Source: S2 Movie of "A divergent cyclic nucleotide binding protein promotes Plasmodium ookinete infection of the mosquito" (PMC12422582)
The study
The authors delete or truncate CBP-O, a putative cyclic nucleotide-binding protein of the rodent malaria parasite Plasmodium berghei, and test what it does in the ookinete, the stage that infects the mosquito midgut.

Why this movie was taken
It is the mutant half of an in vitro motility assay; S1 Movie is the wild-type counterpart. Ookinetes with the whole cbp-o gene deleted (PbΔCBP-O) were cultured, purified on a magnetic column, mixed 1:1 with Matrigel, sealed under a coverslip and kept at 21°C for 30 minutes before widefield imaging with a 40X objective. Single grey panel; bright objects are fluorescent. The gene was replaced by a constitutively expressed GFP cassette, so the signal is probably GFP, but the channel is not stated for this movie. Coloured lines and outlines are overlays from tracking software (MTrackJ is named), not biological signal; whole tracks are already drawn in the first frame. One image every 20 s for 15 min (45 frames). Scale bar 20 µm.

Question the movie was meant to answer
Do ookinetes without CBP-O move in Matrigel, and if so along what paths and how fast?

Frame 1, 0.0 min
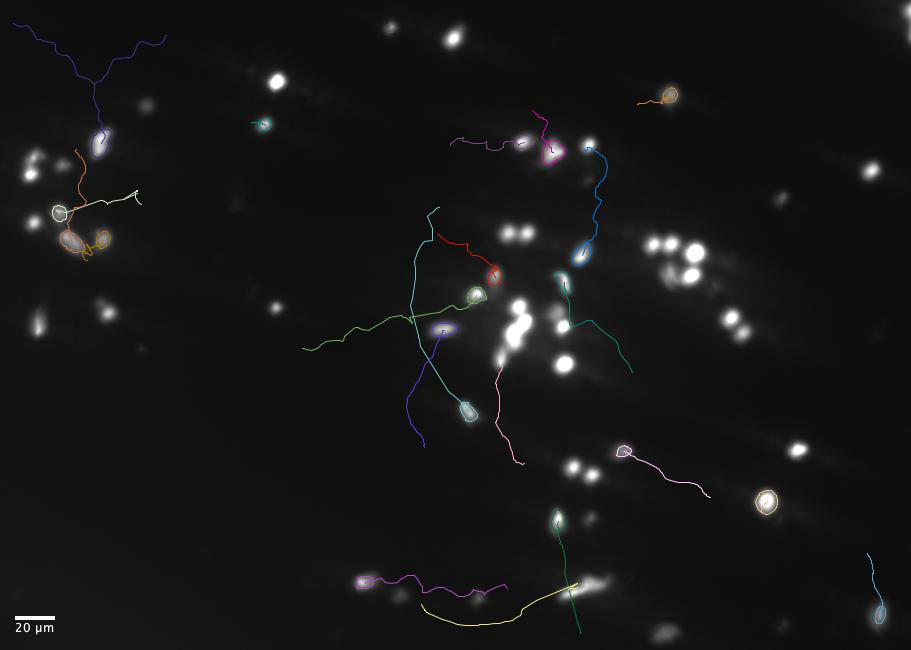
The cells here are *Plasmodium berghei* ookinetes, the motile stage that normally leaves the mosquito blood meal and crosses the midgut wall. An ookinete glides without changing shape much: micronemes release adhesins such as CTRP at the apical end, and an actin-myosin motor beneath the plasma membrane pushes them rearward, driving the cell forward. In work on other mutants, cGMP acting through the kinase PKG, together with calcium signals, keeps this machinery running. CBP-O has predicted cyclic nucleotide-binding features, so it could plausibly belong to that pathway. Deleting it tests whether gliding depends on it, with Matrigel giving the parasites a three-dimensional matrix to grip.

At this moment the mutants are scattered through the gel, some singly and some in clusters. Signal fills whole cell bodies, as expected of cytosolic GFP. Several cells are elongated, roughly 10–15 µm long, so at least some parasites appear to have completed the change from round zygote to ookinete without CBP-O. Many others look round and bright; they could be unconverted females or zygotes, incompletely developed forms, or ookinetes seen end-on, while dim ones probably lie out of focus. A single frame cannot show gliding: the drawn paths anticipate later positions, and the coming frames must confirm them.

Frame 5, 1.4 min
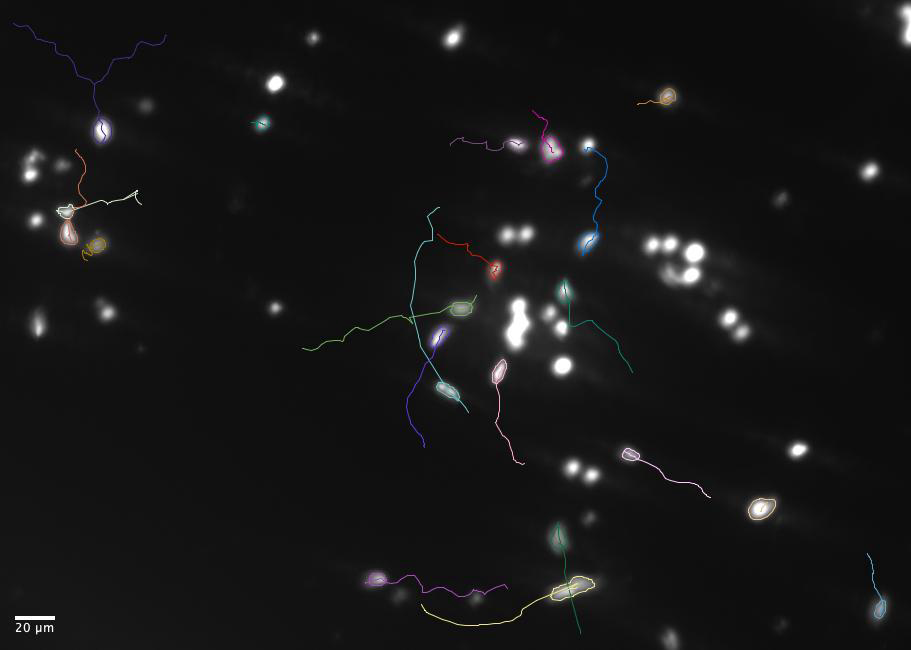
Some ookinetes lacking CBP-O are gliding, so the deletion does not abolish motor-driven movement. The fastest obvious glider, below and left of the central cluster, advances about 15 µm in 80 s (roughly 11 µm/min), and several others cover 6–10 µm (about 4–8 µm/min). This is broadly the range reported for wild-type *P. berghei* ookinetes in Matrigel, but S1 Movie is the proper comparison. Each heads its own way while the round cells among them barely shift, which argues against gel or stage drift and for traction by individual parasites.

One glider looks round at first and then elongated as it turns and sets off, and others reorient too, so some round profiles were indeed ookinetes seen end-on. Those that stay round and still may be unconverted cells or quiescent.

One small round, untracked cell near the top travels about 40 µm, mostly in the last 20 s. That is too fast for gliding, so it is probably being carried by fluid.

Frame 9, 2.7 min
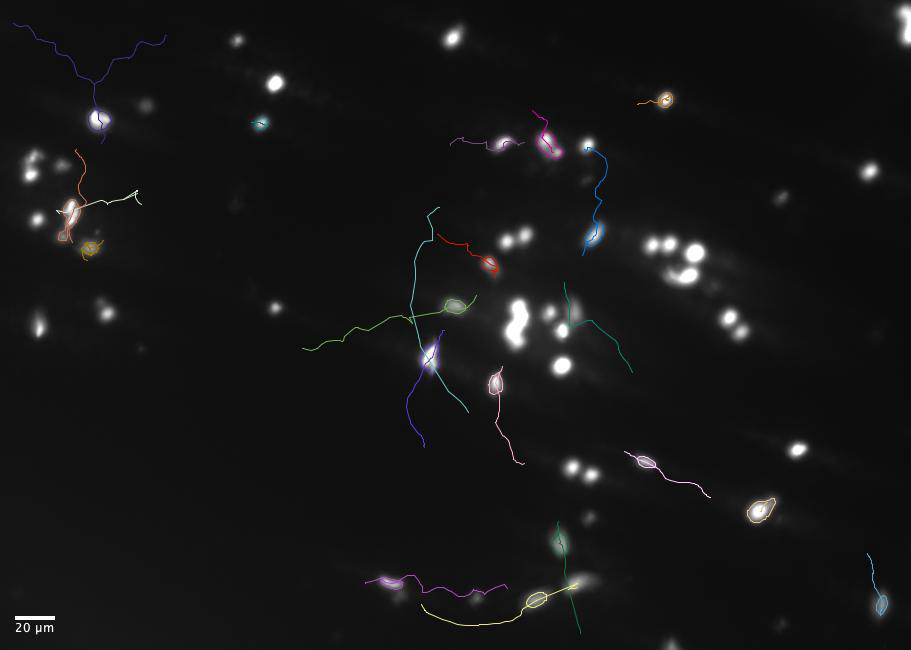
CBP-O-null ookinetes keep gliding, so the motor and adhesin turnover are sustained beyond the first minute. The fast glider below and left of the central cluster covers roughly another 18 µm in 80 s (about 13–14 µm/min), while several others cover 6–10 µm, so pace differs from cell to cell. It meets a second ookinete coming the opposite way and their signals overlap; widefield cannot show whether they touch or pass at different depths. In the left-hand group another ookinete glides into its neighbour until the two read as one bright body.

The long bright body near the bottom proves to be two parasites. One glides away at about 10 µm/min while its dim partner barely moves, so neighbours in the same gel differ in motility. Another glider beside the central cluster blurs and fades as it advances, probably because it is tilting or leaving the focal plane, in which case in-plane tracks underestimate its speed.

The untracked round cell keeps moving in a nearly straight line, at roughly 28 µm/min, while its neighbours stay put. Passive carriage in a local liquid pocket still fits best.

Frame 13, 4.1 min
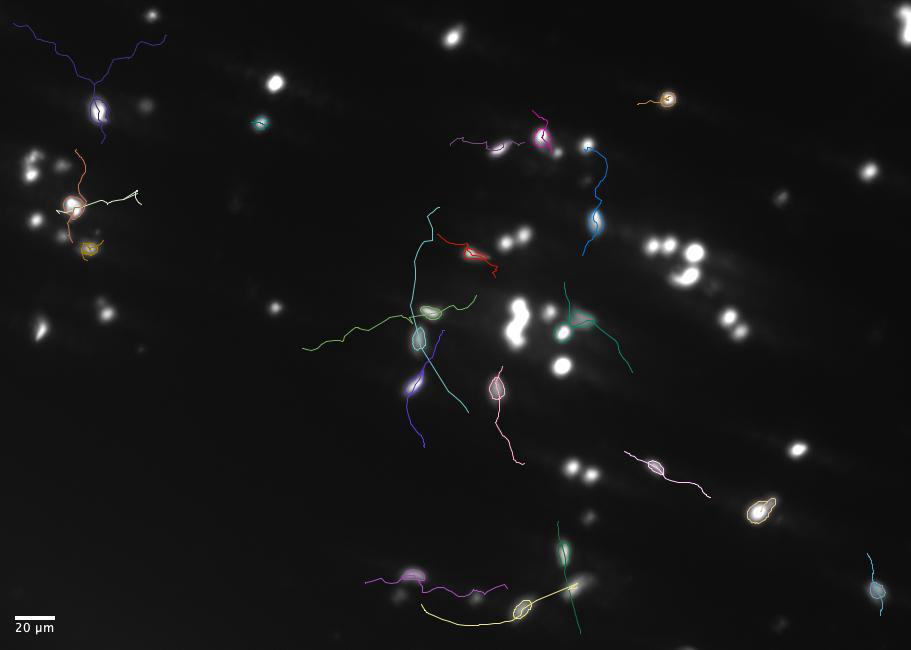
Ookinetes lacking CBP-O continue to glide and turn, but individual cells do not hold a steady pace. The crossing pair separates, each keeping its course. The fast glider slows to about 8 µm/min, while the other covers about 15 µm (near 12 µm/min). One is sharp and slender and the other broad and dim, suggesting they passed at different depths.

The ookinete approaching from the cluster's left side creeps for 40 s, then advances about 9 µm in the next 40 s as its outline sharpens. It probably tilted into the focal plane, so part of this apparent acceleration may be geometry rather than a faster motor. The blurred glider beside the cluster bends and swings onto a new heading, and another near the bottom arches as it moves, showing that these parasites can steer.

The untracked round cell barely moves for 40 s, then veers and shoots off at up to 80 µm/min. This is not the steady course described earlier; intermittent local flow is still likely but unproven.

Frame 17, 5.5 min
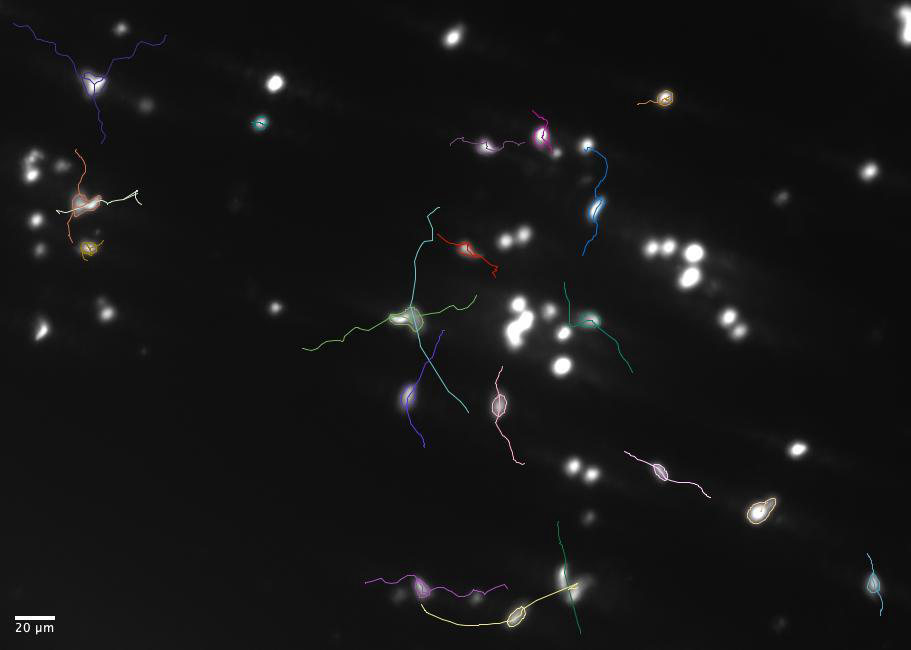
Gliding remains intermittent in the parasites lacking CBP-O. The fast glider creeps for about 40 s, then advances, averaging near 7 µm/min, while the ookinete it crossed earlier falls to about 5 µm/min. The one from the cluster's left side now covers about 16 µm (12 µm/min) and overlaps the fast glider without visibly stopping. Such pace changes could reflect uneven adhesion or secretion, the gel's local structure, tilt or a helical path seen in projection, and the wild-type movie is needed to judge them.

Several parasites are meeting or parting. In the left-hand group, an elongated ookinete slides out of the bright profile formed when two parasites ran together earlier. The glider above that group advances about 13 µm and becomes forked, perhaps two parasites starting to separate. Near the bottom, a glider coming down from above reaches the parasite that was left behind there and overlaps it. Right of the cluster, a dim curved ookinete that lay beside a bright round cell has slid across it until it is hidden in its signal.

The untracked round cell slows to roughly 13 µm/min, within gliding range, so speed alone no longer excludes gliding. A dim round cell in the left-hand group moves similarly far in nearly the same direction while neighbours stay put, which favours local flow.

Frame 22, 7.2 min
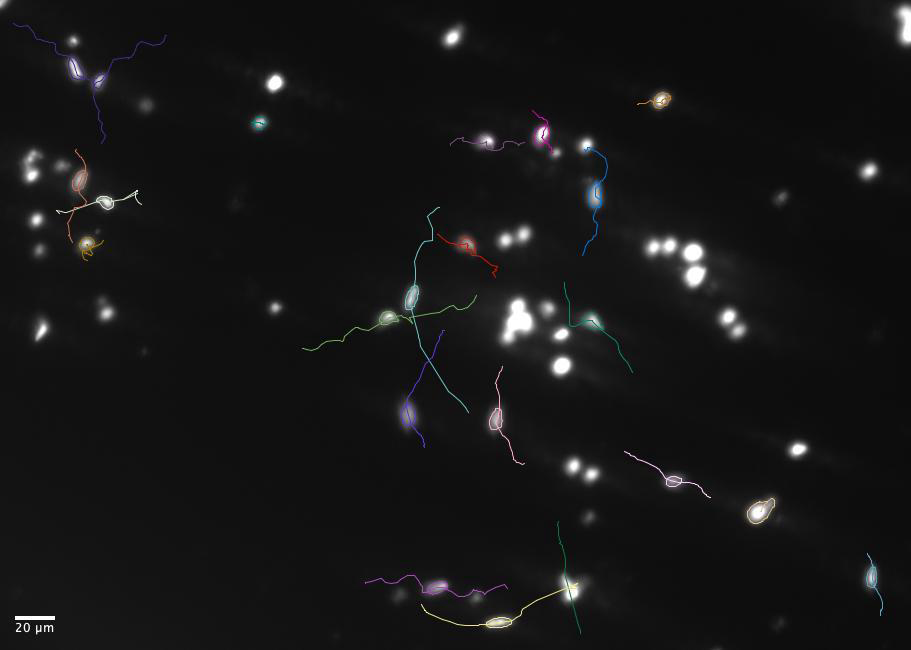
Parasites lacking CBP-O are still gliding after seven minutes, so the motor remains powered, but most of those I can follow are slower. The fast glider inches along for about 40 s, then pulls clear of the ookinete it overlapped, averaging about 7 µm/min. The ookinete it overlapped drops from about 12 to 3–4 µm/min. About half of the others cover 7–9 µm (4–5 µm/min), the rest 1–3 µm, and a few hold or gain speed. Some have also broadened and blurred, so tilting out of plane may account for part of the slowdown; loss of adhesion or signalling is possible but not shown.

The forked body was indeed two parasites: they part on diverging courses and end about 13 µm apart. In the left-hand group the overlapped pair also separates, so contact or close crossing does not trap them. The glider near the bottom, by contrast, still overlaps its bright partner. Bodies in the central cluster shift by a few micrometres, perhaps pivoting.

The untracked round cell, apparently the same one, sits still for a minute, then jumps 11–13 µm per 20 s, which again favours flow over gliding.

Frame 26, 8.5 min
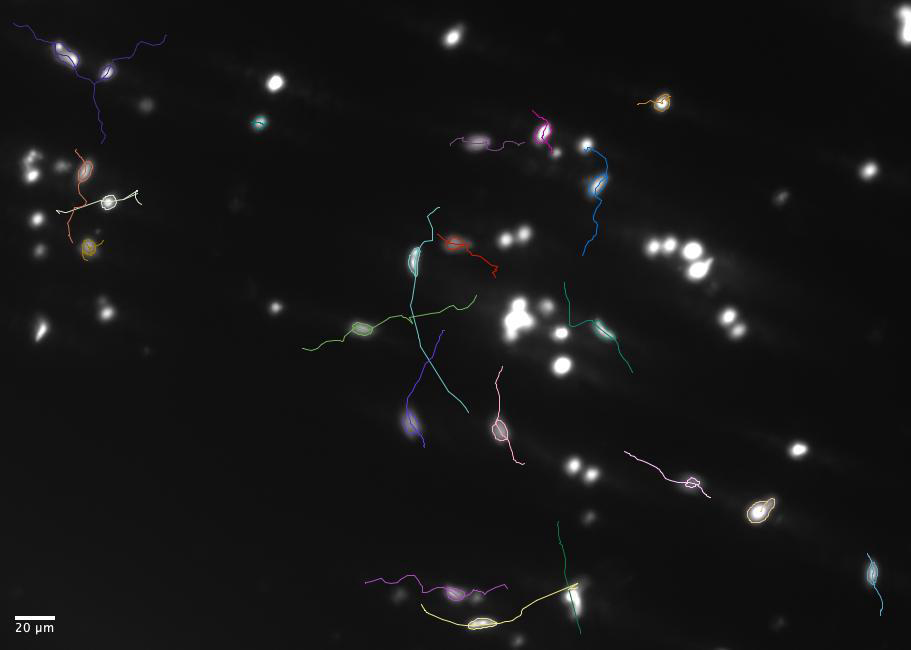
Ookinetes lacking CBP-O have not run down. The fast glider recovers to about 18 µm in 80 s (near 13 µm/min), and the one it overlapped rises from about 3–4 to 10 µm/min, so the earlier slowdown was at least partly temporary. This fits uneven adhesion or gel resistance better than steady loss of motor power. Most others cover 5–10 µm (4–7 µm/min), while the blurred ookinete crossed earlier stays near 3–4 µm/min.

The parasite that had turned beside the central cluster becomes slender and sharp as it advances, consistent with tilting back into plane. Right of the cluster, a pointed end emerges from the bright round cell, on the far side from where the dim ookinete slid over it, so it is probably the front of that parasite coming through. The bright body near the bottom lengthens downward by about 6 µm, probably as the glider that entered from above pushes past its partner.

The untracked round cell, if it is the same one, jumps about 6 µm and then sits still. The glider in that corner approaches until they touch or overlap.

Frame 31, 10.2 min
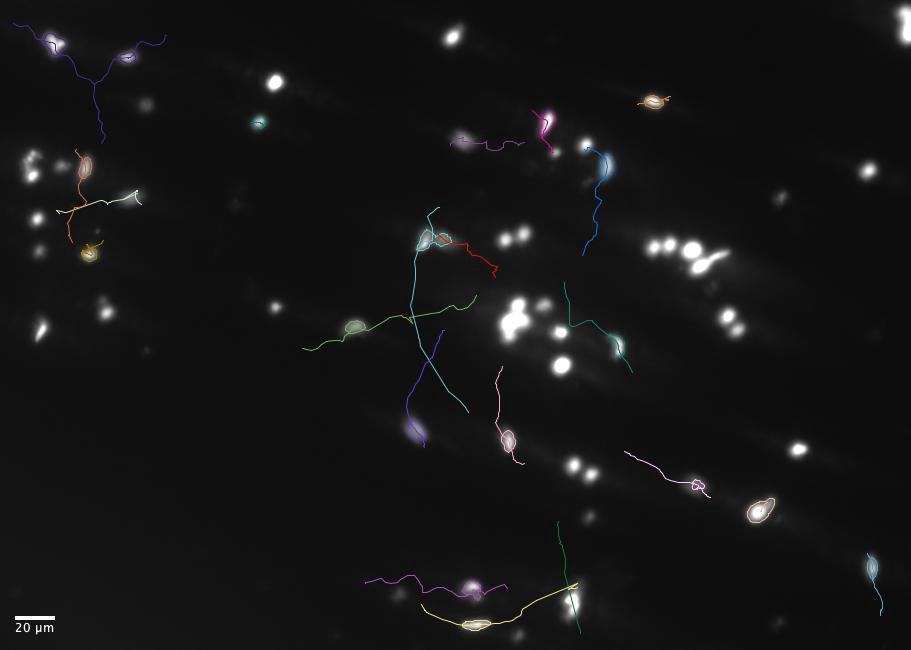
Ookinetes without CBP-O are still gliding at ten minutes, but again unevenly. The fast glider falls to about 7 µm/min and turns toward a slower ookinete coming from the opposite side until their signals overlap. The one it overlapped earlier drops from about 10 to 2–3 µm/min, while the parasite right of the central cluster rises slightly to about 6 µm/min. Cells slow at different times, so local adhesion, gel resistance or tilt explains this better than a shared loss of cGMP signalling or energy.

The pointed end farther right of the cluster becomes a slender arm roughly 10 µm long, mostly in the last 40–60 s. Ookinete development takes hours, so this is not growth; the ookinete that slid over the round cell earlier is probably gliding out on its other side.

Two gliders, one beside the cluster and one above it, bend into arcs as they advance, consistent with the curved *Plasmodium* ookinete body and with steering. Most isolated round cells stay put, so drift still cannot explain these paths.

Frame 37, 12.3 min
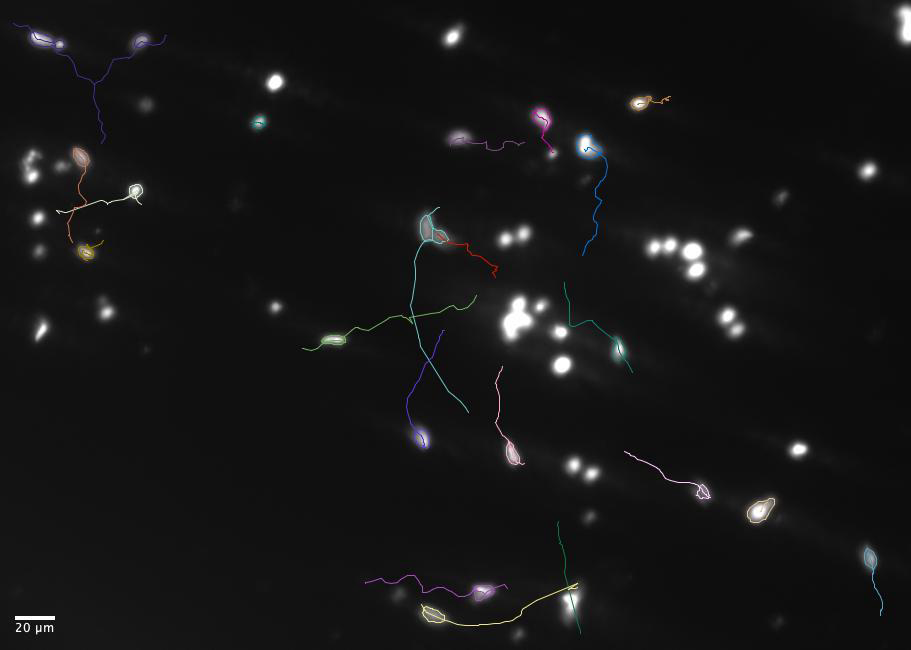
Motility continues past 12 minutes in the ookinetes lacking CBP-O, and the hidden glider is now explicit. The slender arm beside the bright round cell right of the cluster detaches within 20 s and travels about 16 µm (near 8 µm/min), leaving the round cell in place. It was therefore an ookinete moving out of overlap, as suspected. Its blurring on the way suggests tilting through the gel.

The glider near the bottom that earlier left its dim partner is now the fastest. It covers about 22 µm in two minutes at an almost even 11 µm/min, so the mutant motor can also run steadily. By contrast, the former fast glider, overlapping its slower neighbour, averages only about 3 µm/min, and the one just right of the cluster nearly stalls. The ookinete that had dropped to 2 µm/min recovers to about 6.

The arc-shaped glider above the cluster runs into, or passes over, a stationary round cell and merges with its signal. In the left-hand group, an elongated parasite turns round and bright, probably tipping end-on.

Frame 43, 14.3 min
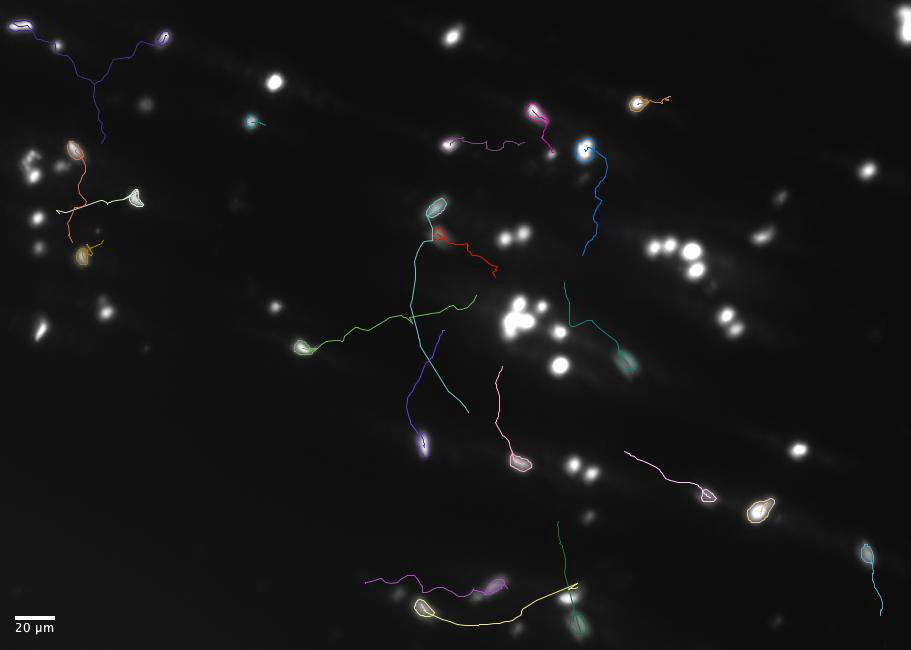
Fourteen minutes in, ookinetes lacking CBP-O still glide and steer. CBP-O is therefore not essential for starting or sustaining motility in this gel, though only a comparison with wild type can reveal a modest speed defect. The ookinete from the cluster's left side covers about 15 µm in two minutes (near 8 µm/min), bending and straightening as it goes. The pair that parted at the upper left each advance about 12 µm on their diverging courses.

The former fast glider pulls clear of its slower neighbour within 40 s and moves on at about 5–6 µm/min, while that neighbour barely shifts. By contrast, the recent fastest glider near the bottom drops from 11 to about 3 µm/min. Where it started, a dim ookinete slides out below the bright partner. It continues the heading of the glider that entered from above nine minutes ago, so this is probably the same parasite, held up for minutes before passing. The glider that ran into a round cell above the cluster advances only about 2 µm and stays merged with it, so some encounters last.

The untracked ookinete that left the round cell advances another 11 µm and sharpens, consistent with levelling into focus. The rounded left-hand parasite becomes pointed again, supporting tipping rather than a lasting shape change.

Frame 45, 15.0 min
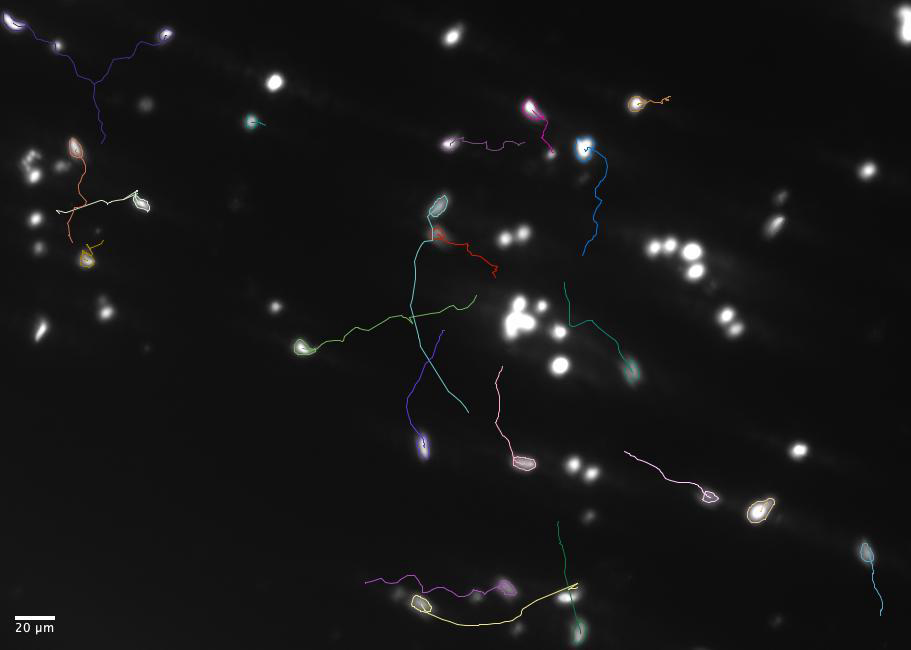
Ookinetes lacking CBP-O are still gliding at the last frame, and individual cells keep switching between advancing and pausing. The one right of the central cluster, which had nearly stalled, moves about 5–6 µm in 40 s (near 8 µm/min). The untracked ookinete farther right covers about 8 µm, swinging to a steeper heading. Near the bottom, another glider makes about 9 µm/min, and the parasite that slid from beneath the bright body moves on by about 4 µm. By contrast, the former fast glider creeps at about 2–3 µm/min, and the ookinete from the cluster's left side almost stops. In the left-hand group, one turns onto a new heading as it advances.

Across 15 minutes, the mutants follow curved, wandering paths, individually ranging from near-stalls to about 14 µm/min, while most round cells stay put. The gliding motor therefore works without CBP-O. Wild-type ookinetes in S1 Movie also stop and start and cover similar distances, so the pauses are not evidence of a mutant defect. This assay cannot exclude a role elsewhere, such as crossing the midgut.

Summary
Ookinetes glide when an actin-myosin motor beneath the plasma membrane drives secreted surface adhesins rearward against the surrounding matrix. In other work, cGMP made by guanylyl cyclase β and acting through PKG, together with calcium, sustains this (PMC2742896, PMC3942320), so a putative cyclic nucleotide-binding protein could matter. Parasites lacking CBP-O were nevertheless gliding by 1.4 min. They moved on independent headings while most round cells stayed put, which points to their own traction rather than drift. By 4.1 min several were steering around bends, and a crossing pair had separated without stopping. Two parasites that first looked like one had parted by 7.2 min. Most slowed around then, but some regained speed by 8.5 min. Later pauses were not synchronised, which argues against a shared loss of motor power. One ookinete slid across a round cell and left it on the far side between 10.2 and 12.3 min. Another reached a bright neighbour near 5.5 min, and a parasite on the same heading, probably the same one, came out beyond it by 14.3 min. Several were still advancing at 15.0 min.

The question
Yes, many ookinetes without CBP-O move in Matrigel. The movie answers this clearly: comparing 0.0, 4.1, 7.2, 12.3 and 15.0 min shows individual parasites advancing along curved, wandering paths. The fastest covers roughly 115 µm (about 8 µm/min overall), and most others I followed average about 2–6 µm/min, with short bursts near 14 and near-stalls. In S1 Movie, a dozen wild-type ookinetes measured in a similar way average about 2–8 µm/min; the median is near 4 µm/min in both. I see no obvious speed defect, but one field of each, chosen by what could be followed, cannot exclude a modest one, and in-plane distances miss movement in depth. Gliding in gel also does not test midgut crossing.

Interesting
1. Individual ookinetes alternate bursts and pauses out of step. This could reflect patchy adhesion, gel resistance, fluctuating calcium or a helical path seen in projection. Wild-type ookinetes in S1 Movie vary at least as much, so I am fairly sure the stop-and-go is not caused by losing CBP-O; its cause is unknown. Volumetric imaging with a calcium reporter, alongside wild type, would test this.

2. Gliders repeatedly blur, sharpen and trace wavy paths. In other work wild-type ookinetes in Matrigel follow left-handed helices with a period of about 1.6 min and a radius near 2 µm (PMC4286792), which 20 s widefield frames resolve poorly. The authors label the magnified S4 Movie as left-handed helical motion of this mutant, so CBP-O is probably not needed for path geometry. I am moderately sure of tilting here, but this movie alone cannot give handedness. Three-dimensional tracking could measure pitch and handedness in both genotypes.

3. Most round bright cells stay still, yet a small untracked one moves about 120 µm in 4 min, then stops and jumps, and finally rests while a glider passes it. The still cells may be unconverted females or zygotes; the jumper is probably carried by fluid. I am fairly sure this is not ordinary gliding, but not of cell identity. Stage markers, tracer beads and an actin inhibitor such as cytochalasin D would distinguish these.

